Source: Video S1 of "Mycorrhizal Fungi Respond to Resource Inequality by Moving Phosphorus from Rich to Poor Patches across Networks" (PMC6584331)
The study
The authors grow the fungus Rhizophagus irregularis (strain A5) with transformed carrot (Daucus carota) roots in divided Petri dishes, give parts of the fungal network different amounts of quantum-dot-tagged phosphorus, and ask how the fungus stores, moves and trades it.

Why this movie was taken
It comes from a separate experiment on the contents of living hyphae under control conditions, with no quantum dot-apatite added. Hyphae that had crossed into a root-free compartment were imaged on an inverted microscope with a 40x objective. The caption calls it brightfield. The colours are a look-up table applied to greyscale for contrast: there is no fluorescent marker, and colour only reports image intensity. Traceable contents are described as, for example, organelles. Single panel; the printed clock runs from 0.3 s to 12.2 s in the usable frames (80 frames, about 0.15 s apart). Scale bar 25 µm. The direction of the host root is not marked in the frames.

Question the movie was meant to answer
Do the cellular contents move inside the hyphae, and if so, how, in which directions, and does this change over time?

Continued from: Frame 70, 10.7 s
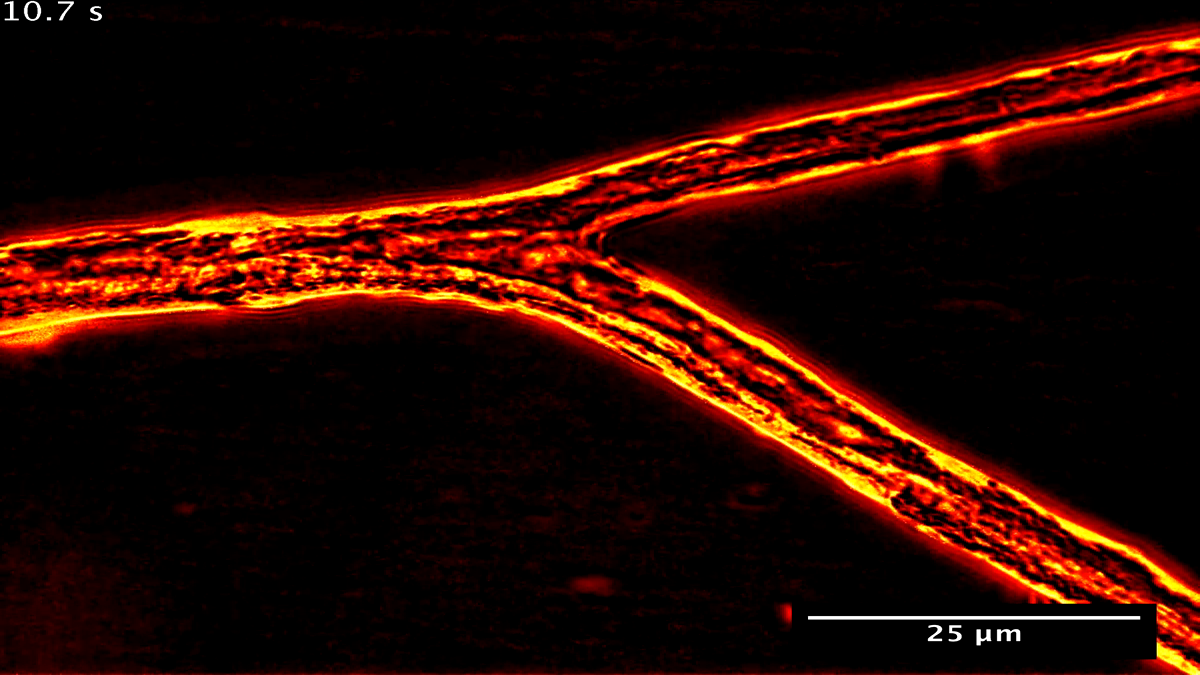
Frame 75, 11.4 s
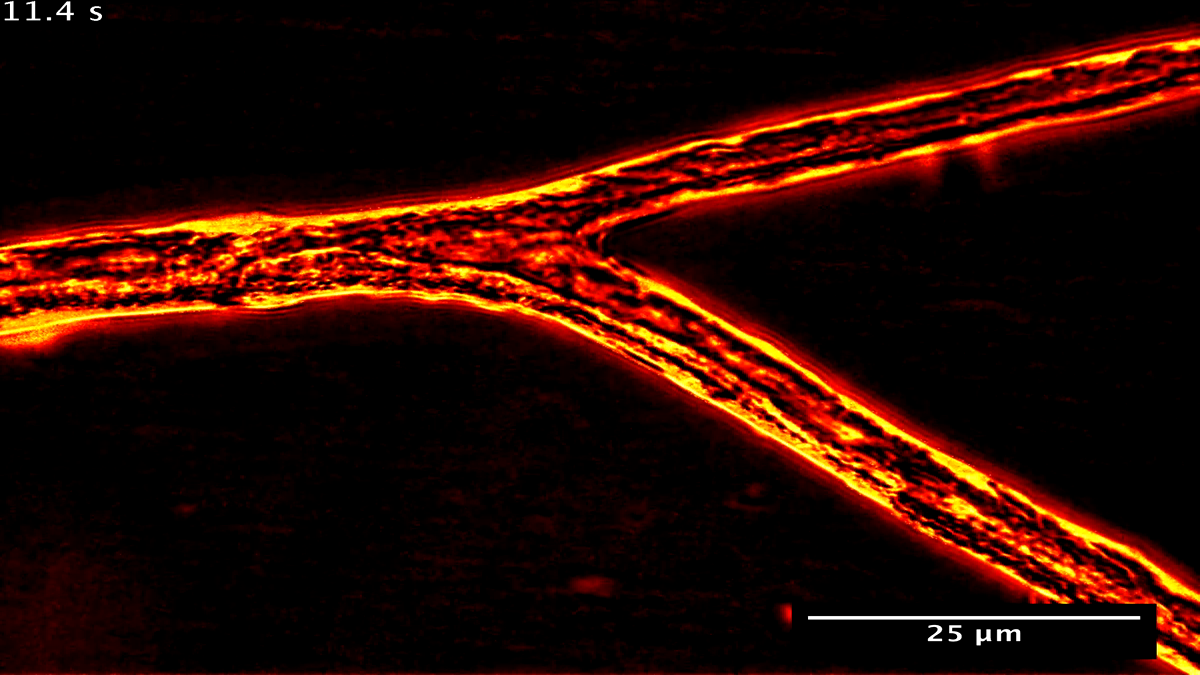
The fungus is halting, and beginning to reverse, the trunk lane that carried its earlier imports. That lane moved away from the fork until a moment ago; by 11.4 s much of it creeps toward the fork at about 1 µm/s, while the outer half of the trunk continues that way at about 6. The lanes stay distinct: by 10.9 s the lengthwise boundary near the fork is a clear arc again, so the broken look at 10.7 s was more likely granules passing over or against it. An internal membrane, a cytoskeletal bundle or simply the edge between two streams could produce such a line.

The thinner branch still exports near the fork at about 6 µm/s, and the cluster coming in from its far part slows to about 4. Inbound movement is thus failing in branch and trunk together, while the outward stream holds its speed, which again suggests separate drives.

The crotch patch loses its bright, compact form by about 11.1 s, yet mottled material remains there, which suits soft, slow contents that deform or shift in depth. In the broader branch, the bright oval dims without travelling measurably, supporting a slow crotch-side lane beside an outer lane that leaves the fork at about 6 µm/s.

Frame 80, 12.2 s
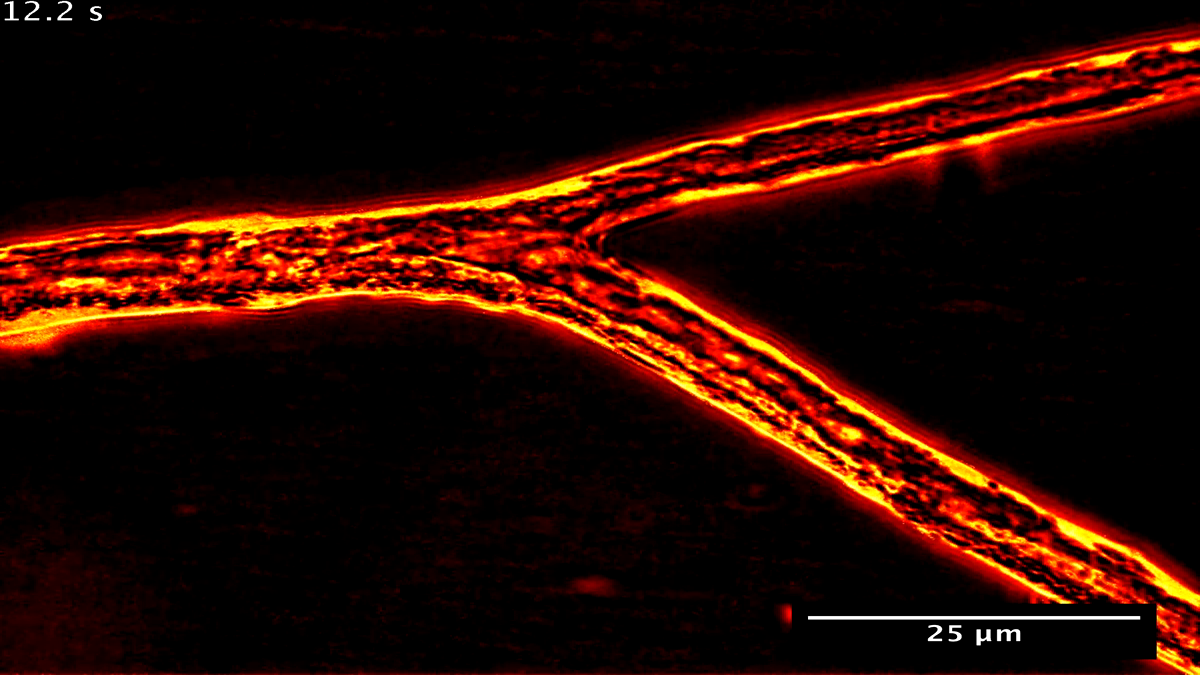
The fungus ends the record with nearly the whole trunk moving toward the fork. The lane that earlier carried imports away from it has turned around and now approaches at about 4 to 5 µm/s, beside an outer half still coming in at about 6. Both branches take this material outward near the junction at about 6 µm/s. In the thinner branch the inbound cluster has slowed to 2.5 to 4 µm/s, and it meets the outbound granules about 25 µm from the fork. Whether they collide or slip past one another in depth is not shown.

In the broader branch, the bright oval is distinct again and keeps its place at every step, so its earlier dimming was probably a small change in depth or overlap. Near the outer wall a sharp edge stays fixed while granules stream past, so it marks a stationary structure rather than slow cargo. The crotch patch persists.

Overall, this movie shows simultaneous two-way traffic: an outward stream that stays near 6 µm/s, and an inward one that rises from about 4 to 20 µm/s in the thinner branch and then fails. The difference hints at separate drives, but neither the driving force nor the rootward direction is shown.

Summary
The hypha of *R. irregularis* is a forked tube with no septum visible at the junction, and it carries cytoplasm in both directions at once while its walls stay still. One stream runs toward the fork through the outer half of the trunk and out along the broader branch at a steady 5 to 6 µm/s from first to last. The other comes in along the thinner branch, rising from about 4 µm/s at the start to 10 by 2 s and about 20 by 5 to 7.9 s, and leaves down the other half of the trunk. It carries a large rounded compartment (1.6 to 6.3 s), a granule-filled body (6.8 to 7.9 s) and a further load (8.2 to 8.5 s), which travel at about 7 to 10 µm/s in the wider trunk. From about 9 s granules from the trunk enter the thinner branch instead, and by 11 to 12 s the trunk's import lane has reversed too. In other work on this fungus, flow was simultaneously two-way in most videos, with transient speeds up to 20 µm/s (PMC11882455). Here neither cargo nor driving force is identified, and the rootward direction is unmarked.

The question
The movie answers it clearly for motion, direction and change. Contents move in all three arms from the first second. Directions oppose each other within single tubes: in the trunk from 0.3 s, in the thinner branch from about 3 s, when a patch moves outward behind the incoming compartment, and in the broader branch, where the crotch-side lane creeps toward the fork at up to 2 µm/s from about 4 to 8 s. Speed and direction change over seconds in the inbound stream, while the outbound stream hardly changes. Apparent short steps, as near 6.0 s, and a burst near 8.5 s come from uneven spacing between views, not from the fungus. For about a second after 7.9 s the thinner branch's direction cannot be read.

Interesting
1. *Opposed lanes in one lumen.* A lengthwise boundary in the trunk (5.7, 8.5 s; partly obscured at 12.2 s) separates streams moving in opposite directions. The opposition is well supported; the nature of the boundary is not shown. A single pressure difference along an undivided tube would not produce it, so motors or separate compartments probably take part. Membrane and cytoskeletal dyes, cytoskeletal inhibitors and a photoactivated tracer in one lane would test this.

2. *A steady stream and a variable one.* The outward stream keeps nearly the same speed in trunk and branches, while the inward one varies severalfold and then reverses in the trunk. They may have different drives, for example motors for one and pressure for the other. The speeds are fairly certain, the cause a guess. Osmotic shifts and motor inhibitors should affect the two differently.

3. *Slow contents beside fast traffic.* The crotch patch, despite fading at times, and an oval in the broader branch (10.0 to 12.2 s) barely travel. They may be tethered or sheltered from flow. Their slowness is fairly certain, the cause is not. Nuclear, lipid and vacuole dyes would help.

